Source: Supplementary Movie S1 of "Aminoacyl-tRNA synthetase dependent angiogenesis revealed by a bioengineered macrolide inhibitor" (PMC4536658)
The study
The authors compare borrelidin, a macrolide that inhibits threonyl-tRNA synthetase (TARS), with two derivatives, BC194 and BC220, in cultured endothelial cells, chick membranes and zebrafish embryos, and ask what TARS does in blood vessel growth.

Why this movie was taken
It is the vehicle control for a pair of live recordings of the trunk; the other movie shows an embryo given 5 µM BC194. A Tg(flk1:dsRed) embryo was dechorionated at about 15 somites and kept 48 hours in 0.025% DMSO, with no macrolide. DsRed (red) is driven by the flk1 promoter and marks endothelial cells. There is a single panel: bright-field video (grey) through a 20x objective, with one single fluorescence image laid over every frame. The red is therefore a still picture, and any real motion is in the grey bright-field layer. The vessels of interest are the trunk inter-segmental vessels. Frame interval, total duration and scale are not given, and no clock or scale bar is printed.

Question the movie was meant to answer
What does blood flow look like in the trunk vessels of a vehicle-treated embryo, and does it differ between inter-segmental vessels?

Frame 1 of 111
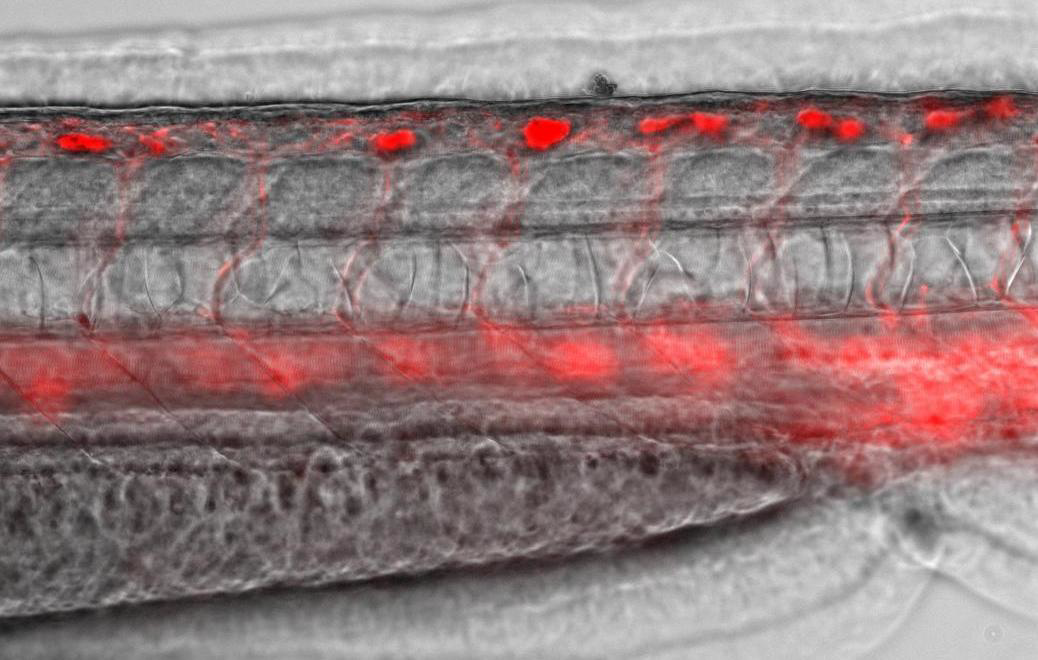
This is the zebrafish trunk in side view, dorsal side up, with the head to the side away from the tapering end of the yolk extension. Below the notochord, with its large vacuolated cells, run the dorsal aorta and posterior cardinal vein. Inter-segmental vessels climb from them past the notochord and neural tube to the dorsal longitudinal anastomotic vessel. In zebrafish generally, the aorta carries blood tailward. Arterial inter-segmental vessels carry some of it dorsally, and venous ones, connected to the vein by secondary sprouts, return it, so neighbouring vessels can flow in opposite directions. TARS charges threonyl-tRNA for protein synthesis, and the study asks whether vessel growth also depends on it. This DMSO embryo shows the circulation without the inhibitor.

Its network looks well developed: flk1-driven DsRed marks a regularly repeated series of endothelial vessels, most traceable from the axial vessels to the dorsal endothelium. Beside the notochord, some show paired walls around a paler core, suggesting a lumen. The strongest dorsal signal is patchy, so continuity of the anastomosis is uncertain. The DsRed layer is one still image, and a single frame cannot reveal flow or tell arterial from venous segments. Only moving blood cells in the bright-field layer can do that.

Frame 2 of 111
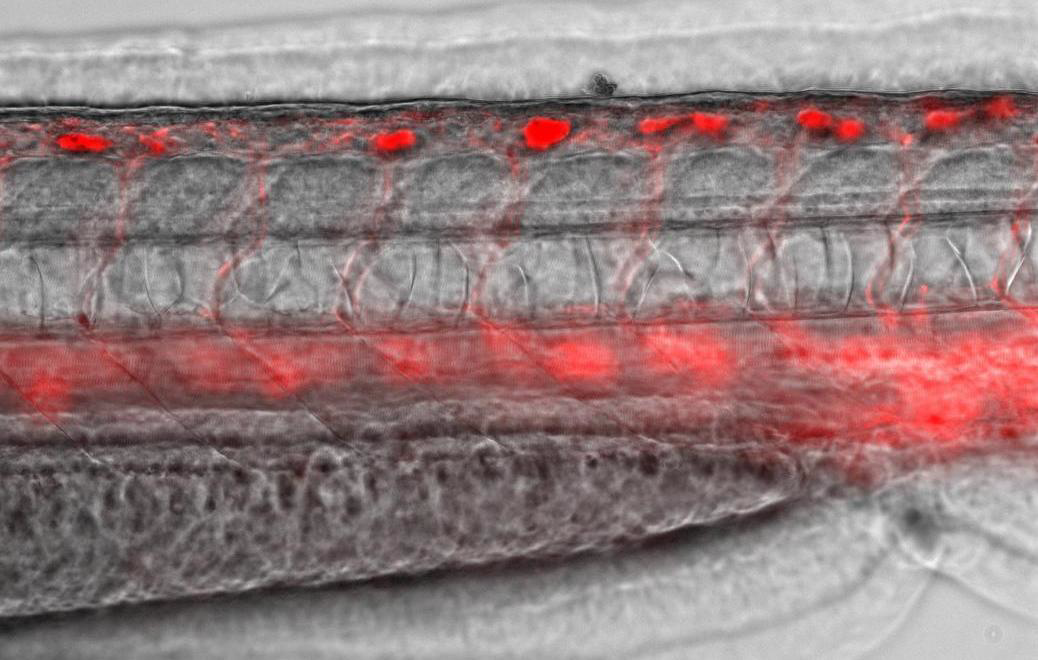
Blood is moving through the aorta while the embryo's trunk holds still. Over this single step the bright-field texture in the aorta changes about twice as much as in the notochord or neural tube, whose borders keep their positions. The body is therefore not twitching, and displacement inside a vessel can be read as blood movement. Red blood cells are probably passing quickly and being replaced by others between exposures, so no individual cell in the aorta can be matched and one step gives no direction there.

Perfusion also probably reaches the inter-segmental vessels. In the sixth vessel from the head end, above the notochord, a dark body about the size of a blood cell lies lower than it did one frame ago. It is probably a red blood cell descending from the dorsal anastomosis, as it would in a venous segment, though a single step could also be two different cells. The other inter-segmental vessels show no displacement I can match yet, so a difference between neighbours remains untested.

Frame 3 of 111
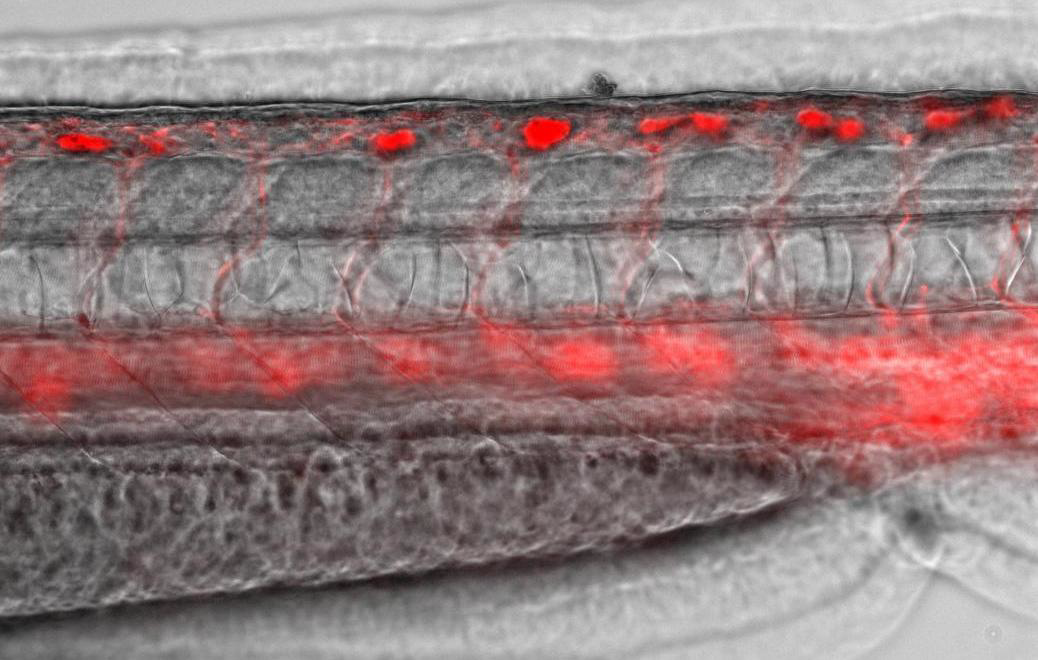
Red blood cells are passing through at least two inter-segmental vessels, and in opposite directions. In the second vessel from the head end, which curves beside the notochord, a pale, elongated cell has moved about a third of the notochord's height dorsally since the last frame. That is the direction expected of an arterial segment fed by the aorta. In the sixth vessel the dark cell above the notochord has dropped again, for the second step running, as expected of a venous segment draining the dorsal anastomosis. The notochord cell boundaries and muscle-segment borders beside both have not moved, so neither twitching nor a focus change explains this, and both lumens must be open.

The darkness along the second vessel's lower bend keeps its tone, so it is wall or overlying tissue rather than blood. The aortic contents have become coarser than two frames ago, probably because the red cells slow enough to be partly resolved. That could be a slow phase of the heartbeat, but one occurrence cannot show it.

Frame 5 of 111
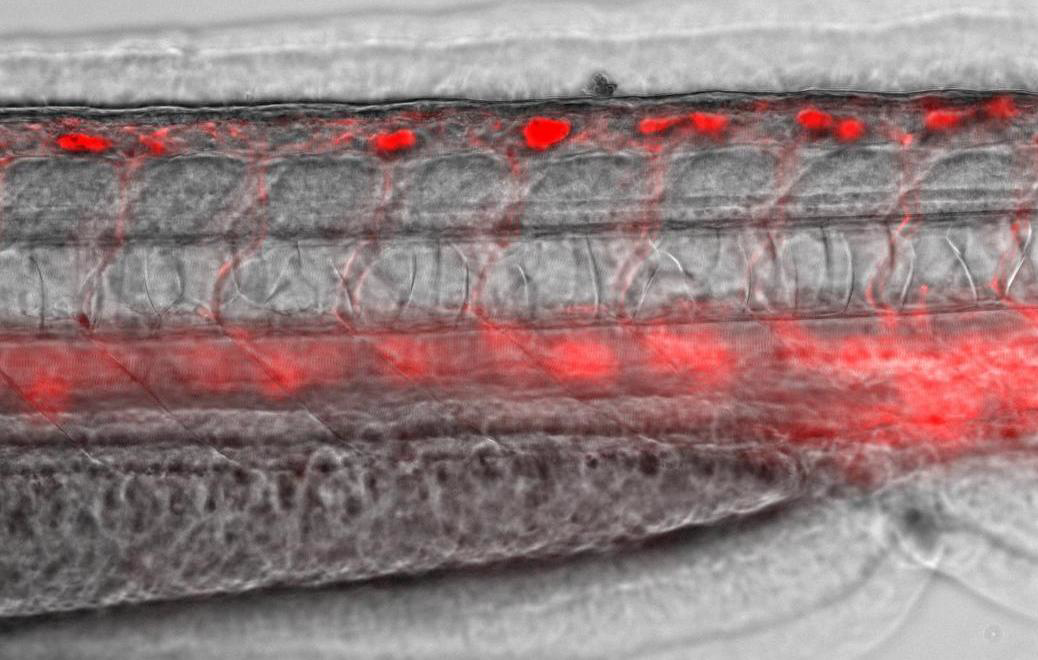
Single red blood cells now leave trackable paths in the inter-segmental vessels. The pale cell in the second vessel reached the dorsal edge of the notochord one frame ago and has now left that stretch, so it crossed the notochord in about two frames, travelling dorsally. In the eighth vessel, at the tail end, a cell that entered the notochord stretch one frame ago is now further down, heading for the axial vessels. Surrounding notochord and muscle-segment borders stay fixed.

Two vessels of the same trunk thus carry blood in opposite senses, which fits an arterial second vessel and a venous eighth one. The descending cell also moves more slowly than the ascending one. A vessel fed directly by the aorta sits at higher pressure than one draining the anastomosis, and this probably explains the difference. In the aorta, the coarse texture of the last two frames is smoothing out, as expected if its cells are speeding up again and blurring.

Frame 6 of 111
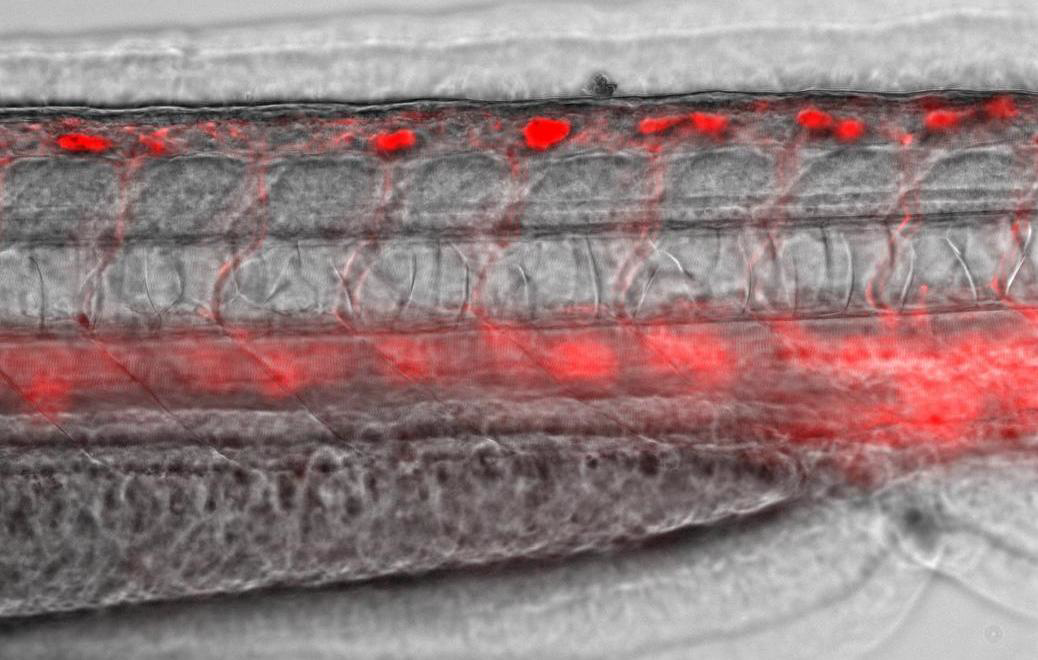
The heart is probably driving the fastest phase of aortic flow now, while single cells continue along several inter-segmental vessels. Aortic texture is drawn out lengthwise and changes less from frame to frame than at any earlier step. This is what a strongly blurred column of fast red cells would show, with no single cell sharp enough to alter the picture.

In the eighth vessel the descending cell continues ventrally beside the notochord, blurred over a longer stretch, so it too may be feeling the pulse. In the headmost vessel a pale cell has just appeared at the dorsal edge of the notochord. In the sixth, another dark cell lies above the notochord, whereas the small bright patch near that vessel's base keeps its place and is fixed tissue rather than blood. The fourth vessel shows only a faint change at its root. Inter-segmental perfusion is therefore present but uneven, with cells entering one at a time in some vessels.

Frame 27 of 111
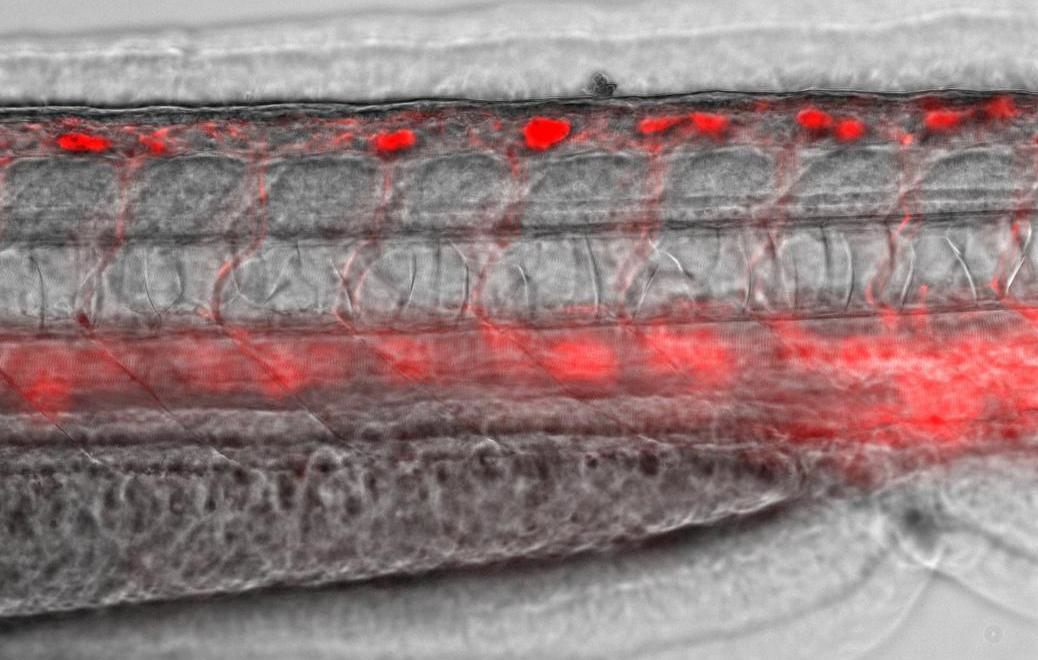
The heartbeat drives the aorta, and neighbouring inter-segmental vessels carry blood in opposite directions while the trunk stays still. Every five frames or so (8, 13, 18, 23) the aortic contents break into coarse mottling as cells slow, then smear as they speed up. In the slow frames texture shifts tailward, so the aorta carries blood away from the head.

The inter-segmental vessels differ. In the second vessel, single cells shoot dorsally, nearly one per beat. The fifth and seventh carry denser columns dorsally, with their motion rising and falling at the same rhythm. The sixth carries a dense column ventrally, and the third probably does too. In the headmost and eighth vessels, discrete cells descend slowly; one takes about thirteen frames to pass the notochord in the headmost, nearly stalling on the way. The fourth passes only a rare cell, dorsally.

Dorsal cells run tailward from the fifth vessel to the sixth, headward from the seventh to the sixth, and tailward from the seventh to the eighth. The anastomosis thus links arterial feeders to venous drains. The dark spot at the headmost vessel's base and the second vessel's dark bend are fixed tissue.

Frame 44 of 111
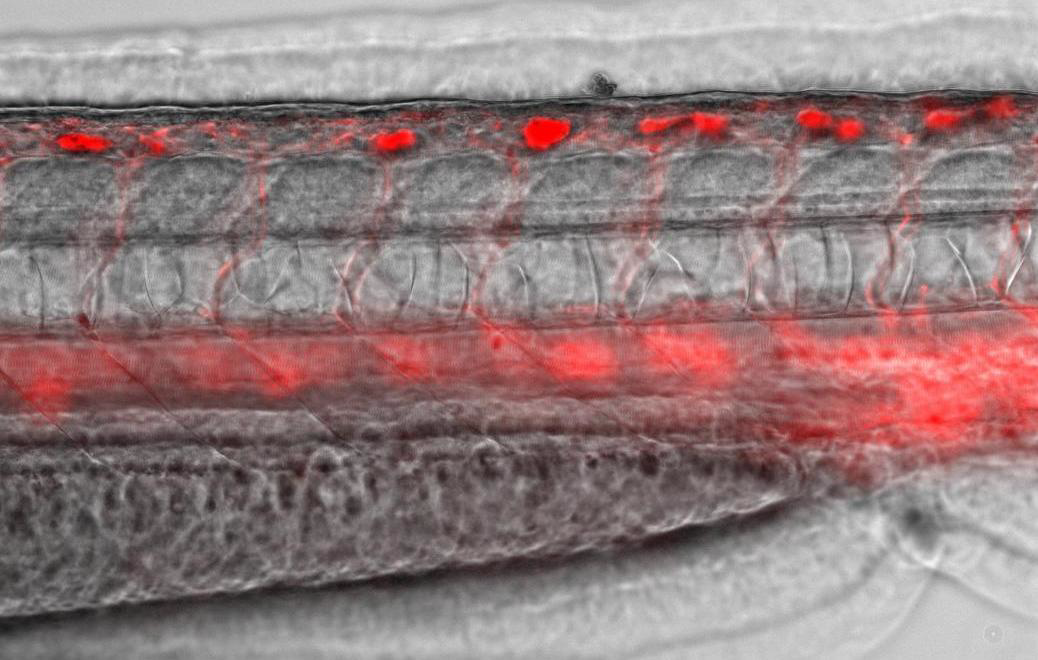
Aortic flow continues beat by beat, but the slow venous inter-segmental vessels have run out of red cells. Coarse mottling returns near frames 28, 33, 38 and 43, keeping the five-frame rhythm, so the heart has not faltered. Yet the last cell in the headmost vessel reached the axial vessels near frame 34, and in the eighth near frame 39, and no new cell has begun to descend beside the notochord in either. The second vessel also carries few cells until a bright one climbs past its bend at frames 42–43; the bend itself does not change. The fifth, sixth and seventh vessels keep their dense columns moving. Few red cells may simply be reaching those branches, while plasma could still be flowing unseen.

A small, compact dark body now lies in the aorta just below the notochord, beneath the root of the fourth vessel. It is probably a red blood cell caught in focus near the vessel's mouth, but I cannot tell whether it is entering or passing by. The network shows no narrowing or collapse, and the headmost vessel's basal spot persists as fixed tissue.

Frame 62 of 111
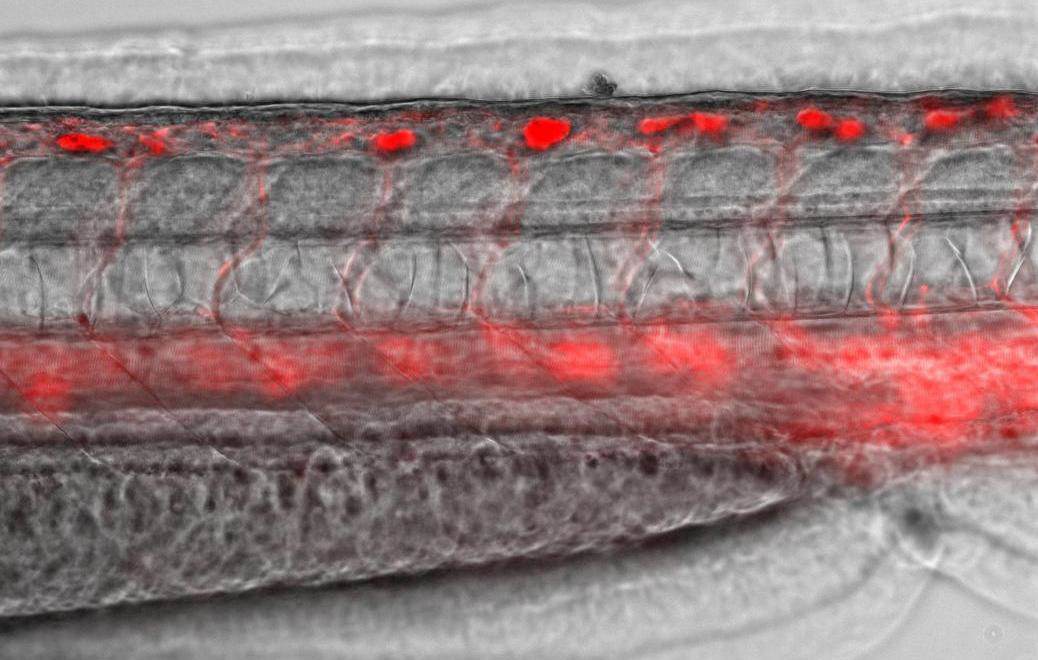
Red cells return to the venous inter-segmental vessels, and one enters the nearly empty fourth vessel. At frames 46–49 a cell sits in the fourth vessel's mouth beside the lower edge of the notochord, then at frames 49–50 a cell crosses the notochord dorsally. It may be the dark body seen in the aorta below that root, but the link was not followed. This makes the fourth a perfused, probably arterial segment that red cells seldom enter. A narrow lumen or a root that skims mostly plasma from the aorta could explain that.

In the headmost vessel a single cell descends past the notochord in about one heartbeat, from frame 50 to 54, much faster than the earlier ones, so speed in one vessel varies widely. Cells begin descending again in the eighth vessel from about frame 57. The fifth and seventh still carry blood dorsally and the sixth ventrally. Aortic mottling recurs near frames 48, 53, 57 and 62, on the same rhythm. The dark spot at the headmost vessel's base stays in place as fixed tissue.

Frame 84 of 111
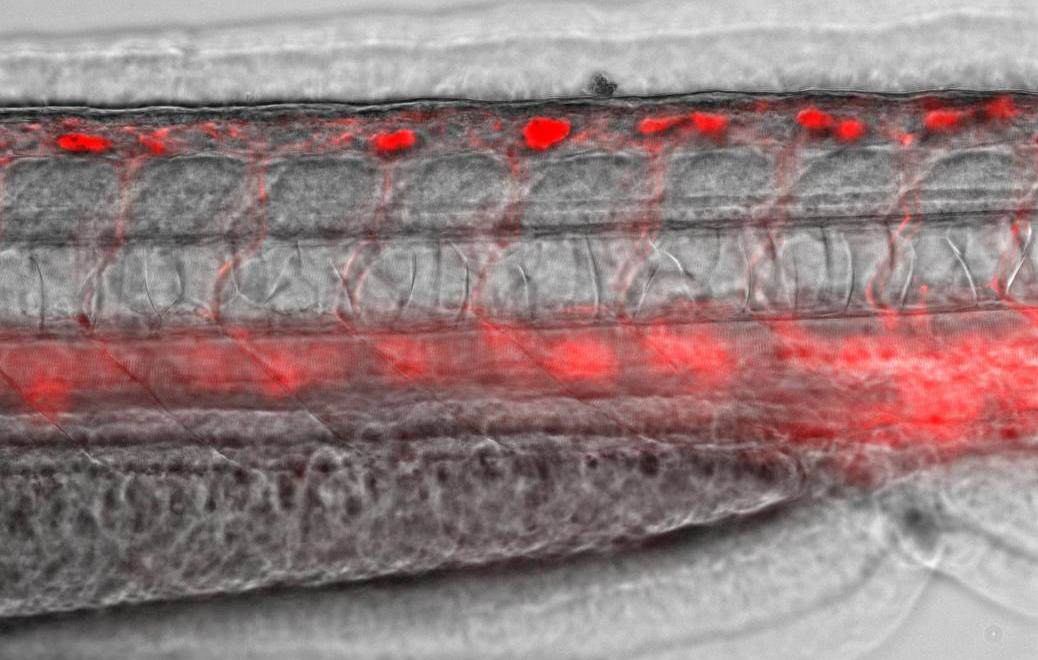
The aorta keeps its regular pulse and the venous inter-segmental vessels fill again. Aortic mottling returns near frames 67, 72, 77 and 82 and has now smoothed, as expected two frames after a slow phase. The cycle lasts about five frames, and the coarse phase occupies only one or two of them. With no frame interval this gives no heart rate in real time.

Several cells descend the headmost vessel between frames 66 and 79, and a train of cells descends the eighth over much the same period. They travel about a tenth of the notochord's height per frame. In the second vessel, cells climb at frames 64, 67–68 and 72–73, spaced roughly by the heartbeat, so its filling is probably pulse-driven. The fifth and seventh vessels still carry blood dorsally and the sixth ventrally, faster than the headmost and eighth. The fourth passes only faint, isolated signals.

Alternate arterial and venous roles therefore hold through the refill. The dark basal spot of the headmost vessel pales only slightly while cells pass it, so it is fixed tissue beside the lumen.

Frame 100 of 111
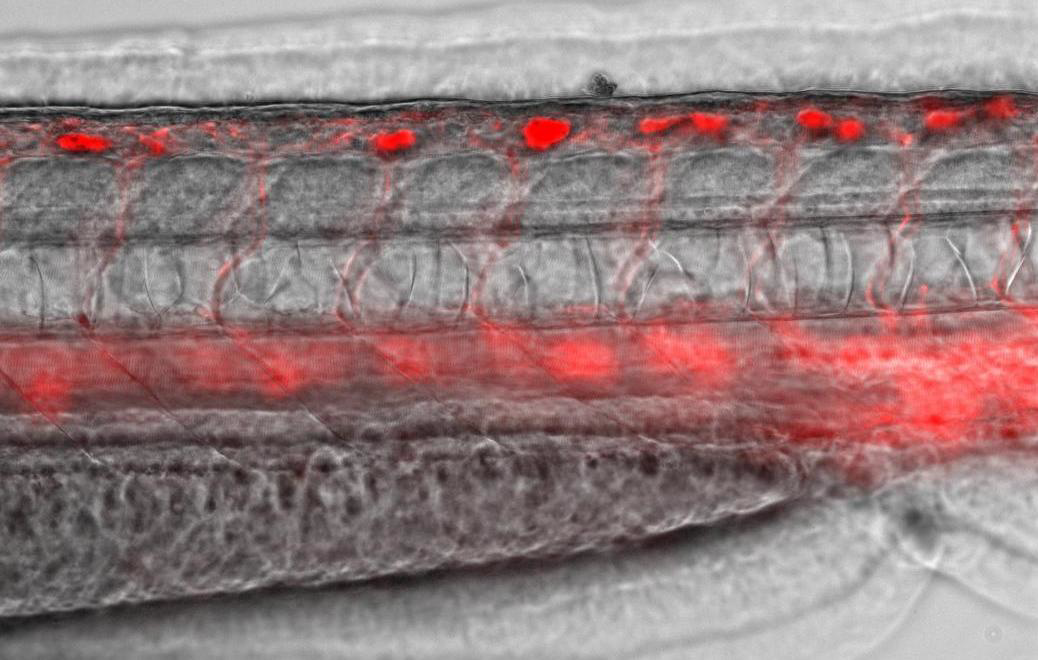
Aorta and vein carry blood in opposite directions with different pulsatility. Aortic mottling recurs near frames 87, 92 and 97, and its texture is fine again now. Its tailward shift is largest early in each measurable part of the cycle and falls to about a third of that as cells slow. In the posterior cardinal vein, texture shifts headward by roughly half a muscle segment per frame, a weak match but similar in most of the cycle. That would fit a pulse damped by passage through the small vessels, although DsRed and defocus blur the vein.

The inter-segmental pattern persists. Cells descend the headmost vessel in close succession, and a clump of cells descends the eighth from frame 85 to 94, after which its notochord stretch is empty. In the second vessel cells climb at frames 87–88, 91–93 and 97–98, roughly one per beat. The fifth and seventh carry blood dorsally and the sixth ventrally. A cell crossing the headmost vessel's dark basal spot makes it paler near frame 91; the spot then returns, which confirms it as fixed tissue. The trunk stays still.

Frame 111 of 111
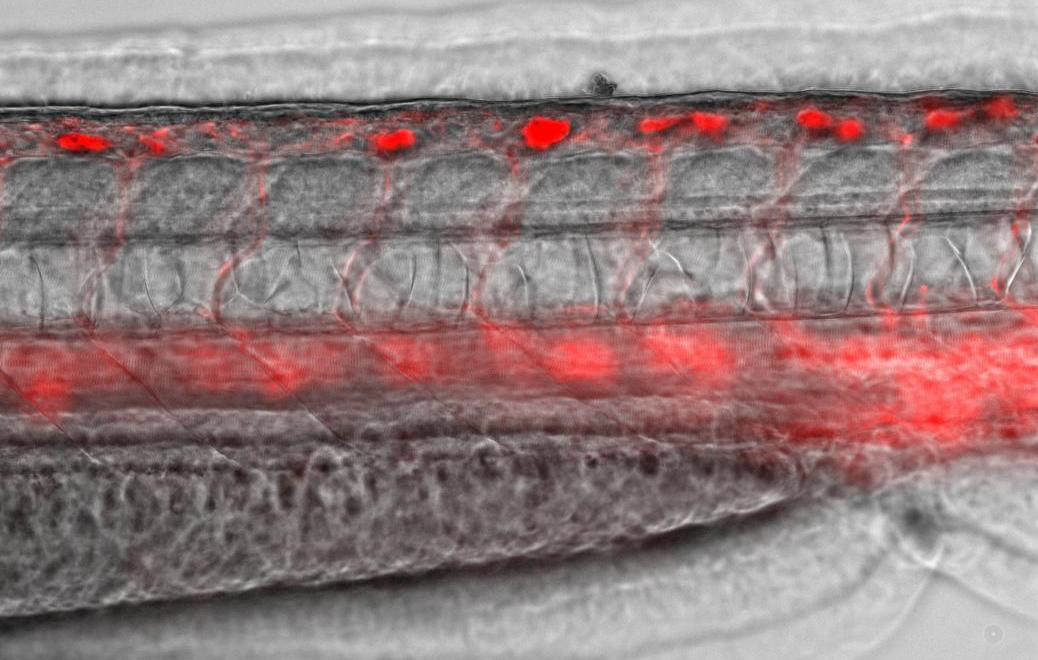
The trunk circulation ends as a working loop, with inter-segmental vessels running in alternate directions. Successive cells descend the headmost vessel from frame 104, and a train of cells descends the eighth, still moving now beside the notochord. In the second vessel cells climb at frames 102–103 and 105–107. The fifth and seventh vessels carry dense blood dorsally and the sixth ventrally. The sixth vessel's bright basal patch is present throughout and is fixed tissue; its slight flicker comes from cells passing. The fourth vessel remains almost free of red cells.

The headmost vessel's dark basal spot is paler now because descending cells are reaching it, just as it paled briefly near frames 104–105 and recovered. It has not cleared, so there is no sign of a stalled cell being released.

Aortic mottling recurs near frames 102 and 107, on the unchanged five-frame rhythm. Overall, this DMSO embryo has pulsatile aortic flow, opposite flow in neighbouring segments and clearly unequal red-cell traffic between vessels. Rates in real time and the molecular identity of each vessel remain unknown.

